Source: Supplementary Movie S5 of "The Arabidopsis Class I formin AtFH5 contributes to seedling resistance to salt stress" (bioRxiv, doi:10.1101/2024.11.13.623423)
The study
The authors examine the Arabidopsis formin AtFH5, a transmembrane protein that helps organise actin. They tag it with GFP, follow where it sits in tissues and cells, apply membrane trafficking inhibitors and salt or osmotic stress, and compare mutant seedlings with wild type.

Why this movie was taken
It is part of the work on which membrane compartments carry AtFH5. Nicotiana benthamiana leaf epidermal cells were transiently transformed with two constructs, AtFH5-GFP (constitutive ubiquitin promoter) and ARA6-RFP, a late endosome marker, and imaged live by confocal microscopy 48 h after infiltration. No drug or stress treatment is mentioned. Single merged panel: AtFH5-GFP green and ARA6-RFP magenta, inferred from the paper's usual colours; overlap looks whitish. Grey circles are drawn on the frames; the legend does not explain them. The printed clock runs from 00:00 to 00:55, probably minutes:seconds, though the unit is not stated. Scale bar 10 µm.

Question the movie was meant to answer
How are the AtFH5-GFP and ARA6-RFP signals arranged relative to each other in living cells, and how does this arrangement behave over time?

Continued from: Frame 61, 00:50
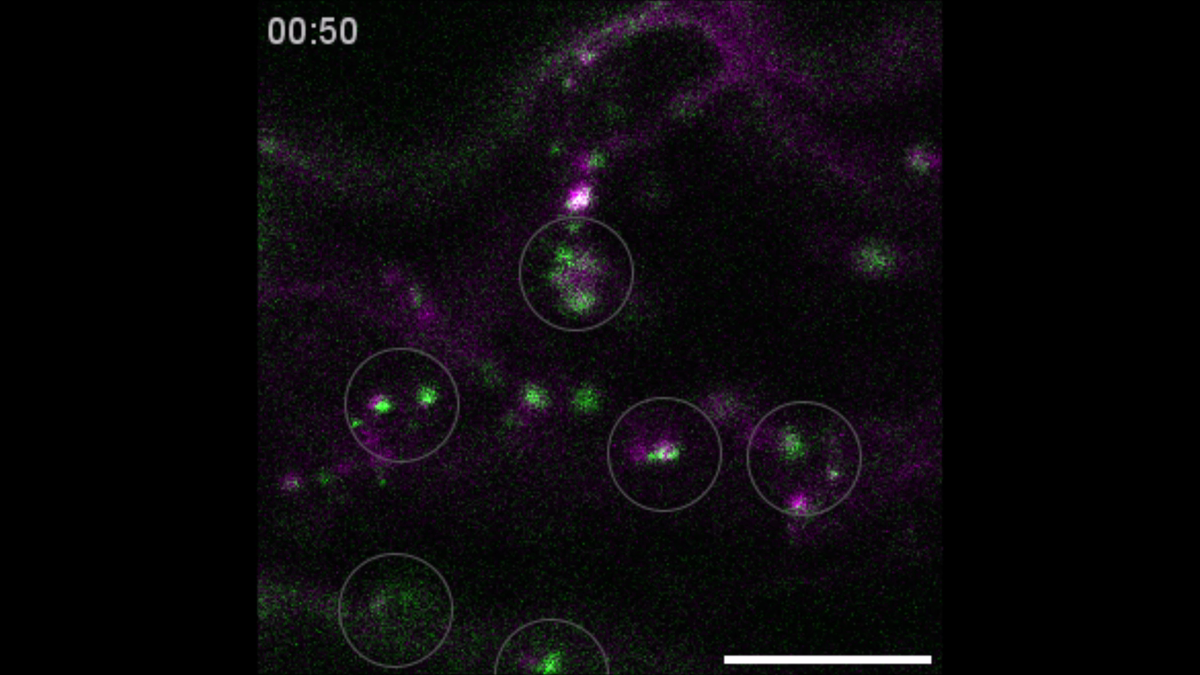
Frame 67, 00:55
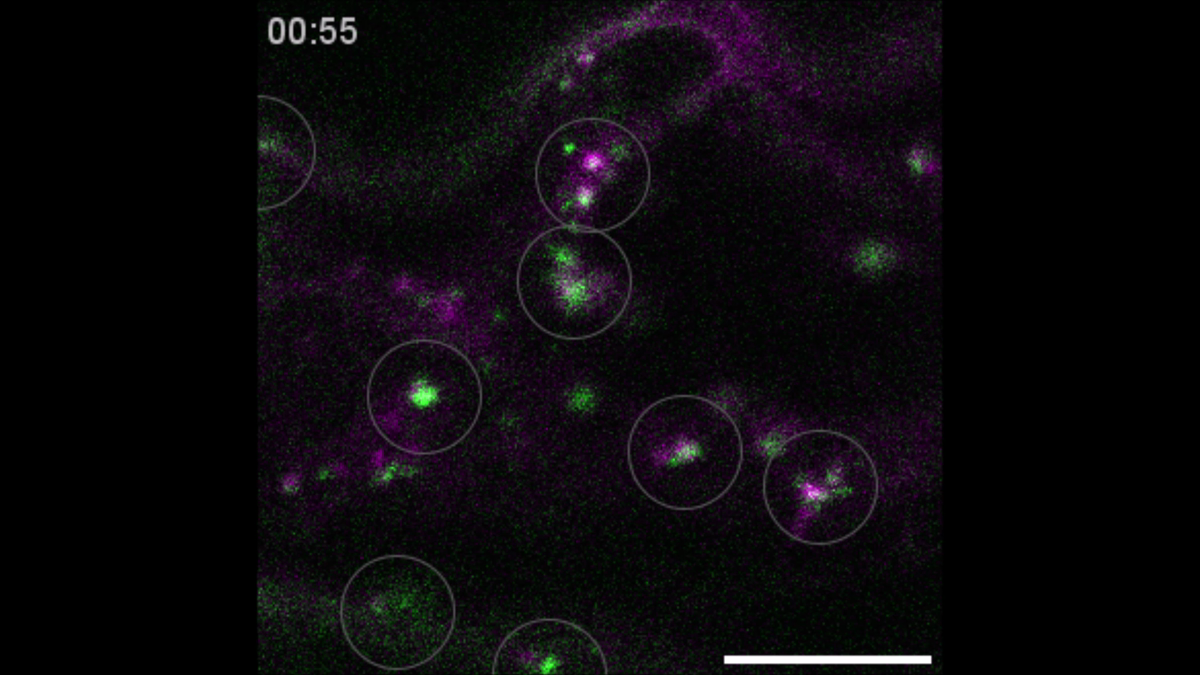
The left AtFH5 compartment regains its lost signal, probably because another body has joined or come to lie over it. At 00:50 it was small, with the far-left body 2.2 µm to one side and a bright AtFH5 body about 5 µm to the other; both are now gone, and one large round AtFH5 body with ARA6 on its edge sits in its place. Its AtFH5 signal more than doubles and slightly exceeds that at 00:45. Either vanished body could supply about this much, so docking or fusion with the far-left arrival, return of a part that had left, or recovered focus all remain possible. The far-left body could instead have diverted toward the new AtFH5-ARA6 spots below.

The ARA6-rich group argues for reversible contact. Its single overlapping body separates again into two about 1.7 µm apart: one sits where the AtFH5-richer body was at 00:45, while the ARA6-richer one now lies on the group's far side, as though it had slid past. The fusion I raised last time therefore loses support.

The lower pair moves another 1 µm with ARA6 trailing, so this attachment survives. Farther right, an ARA6 body now meets several AtFH5 spots. The upper cluster closes up again without leaving its place.

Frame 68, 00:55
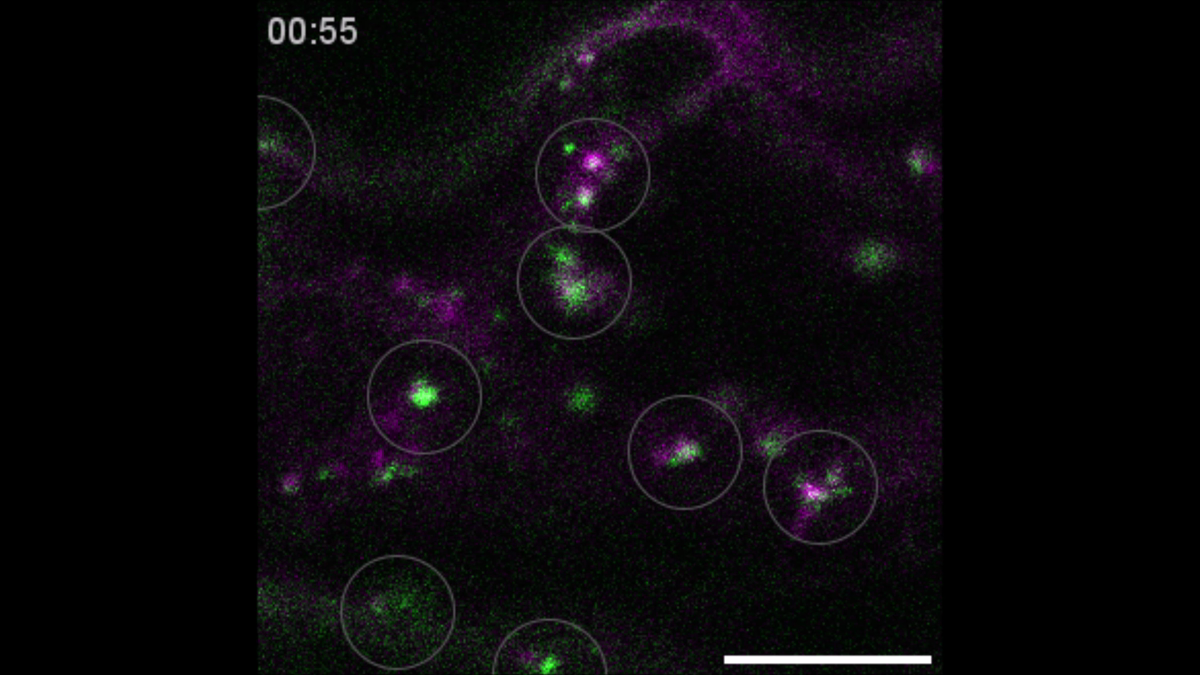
The AtFH5 and ARA6 compartments show nothing new here: the clock still reads 00:55 and every body, down to the faintest carriers, sits exactly where it was, so this is the same moment held and not a halt in traffic. It therefore cannot show whether the enlarged left AtFH5 body is a lasting union or two bodies that would have parted again.

The final arrangement still shows the range of associations: ARA6 bodies with whitish centres that probably carry some AtFH5, the lower pair with ARA6 trailing at one side, and an AtFH5 body above the lower pair's former place with no visible ARA6. This mixture fits a formin that passes through or touches late endosomes without being confined to them. Whether AtFH5 builds actin at these contacts remains a guess, as no actin is labelled.

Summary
AtFH5, a membrane-spanning formin, rides on vesicle-sized to micrometre-sized compartments. Many of these touch or partly overlap late endosomes marked by ARA6. Some stay in place throughout: the right body, the AtFH5 body above the lower pair, and the upper cluster, which nevertheless remodels, its AtFH5 curving around a central ARA6 zone at 00:45–00:50. Others move in bursts. The left body paused until 00:15, covered about 3.6 µm by 00:25, then stopped, with a small ARA6 overlap on the same flank throughout. The lower pair moved about 5 µm net between 00:20 and 00:55, its two markers changing orientation but staying together. Small carriers came and went. At 00:50 the left body held half its AtFH5 signal while an equally bright body appeared 5 µm away; at 00:55 it was large again and two nearby bodies had gone.

Pausing and running fit myosin-driven transport along actin with intermittent tethering. This is inference, because neither actin nor myosin is labelled, and the speeds assume the clock counts seconds.

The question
Largely answered for arrangement, partly for mechanism. AtFH5 and ARA6 are closely associated but not identical. Counting over all twelve time points (the same bodies recur), about 44% of bright AtFH5 spots have an ARA6 peak within 0.4 µm, against 3% when the ARA6 positions are mirrored. In the companion movie with a Golgi marker (S3) the figure is about 1%, so the ARA6 association is not simply crowding. Some AtFH5 bodies lack it: the one above the lower pair shows no ARA6 from 00:45, which also argues against signal leaking between channels. The association can persist during movement, most clearly in the left body (to 00:45) and the lower pair; the lowest marked AtFH5 body and an ARA6 body about 1.2 µm from it also shift together. Other contacts loosen or rearrange (00:05, 00:25–00:30, 00:50–00:55). Physical attachment is likely for some pairs, but co-movement alone does not prove it: in N. benthamiana epidermis, speeding up one organelle can indirectly alter the motility of others (PMC13680970). The movie cannot separate touching organelles from domains of one membrane, because the bodies are near the resolution limit and lie in one optical plane. In the fast-moving pairs ARA6 often lies on the trailing side, so a delay between channel scans may exaggerate the offset. Constitutive expression may also enlarge or redistribute AtFH5 compartments.

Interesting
First, the still AtFH5 body above the lower pair loses its ARA6 cap by 00:05 and its last ARA6 neighbour by 00:45, without moving. It may belong to another compartment, or have released its late endosome. Confidence is moderate for the loss and low for the cause, since ARA6 may have left the focal plane. Tracking many bodies alongside trans-Golgi and endoplasmic reticulum markers would test this.

Second, the lower pair carries a dimmer ARA6 patch whose position around AtFH5 changes from step to step (00:05–00:55), whereas the left body keeps its ARA6 on one flank at rest and during its run. The first may be a late endosome held loosely at a contact, the second a shared or tightly joined body. Confidence is moderate for the difference and low for mechanism. Fast simultaneous two-channel volume imaging, with an actin marker and latrunculin B or myosin inhibition, would help.

Third, the left body's halving at 00:50 and recovery at 00:55 could be splitting followed by docking or fusion, or a change of focus. Confidence is low, because each change falls between frames. Longer, faster imaging with photoconvertible AtFH5 would show whether contents mix.

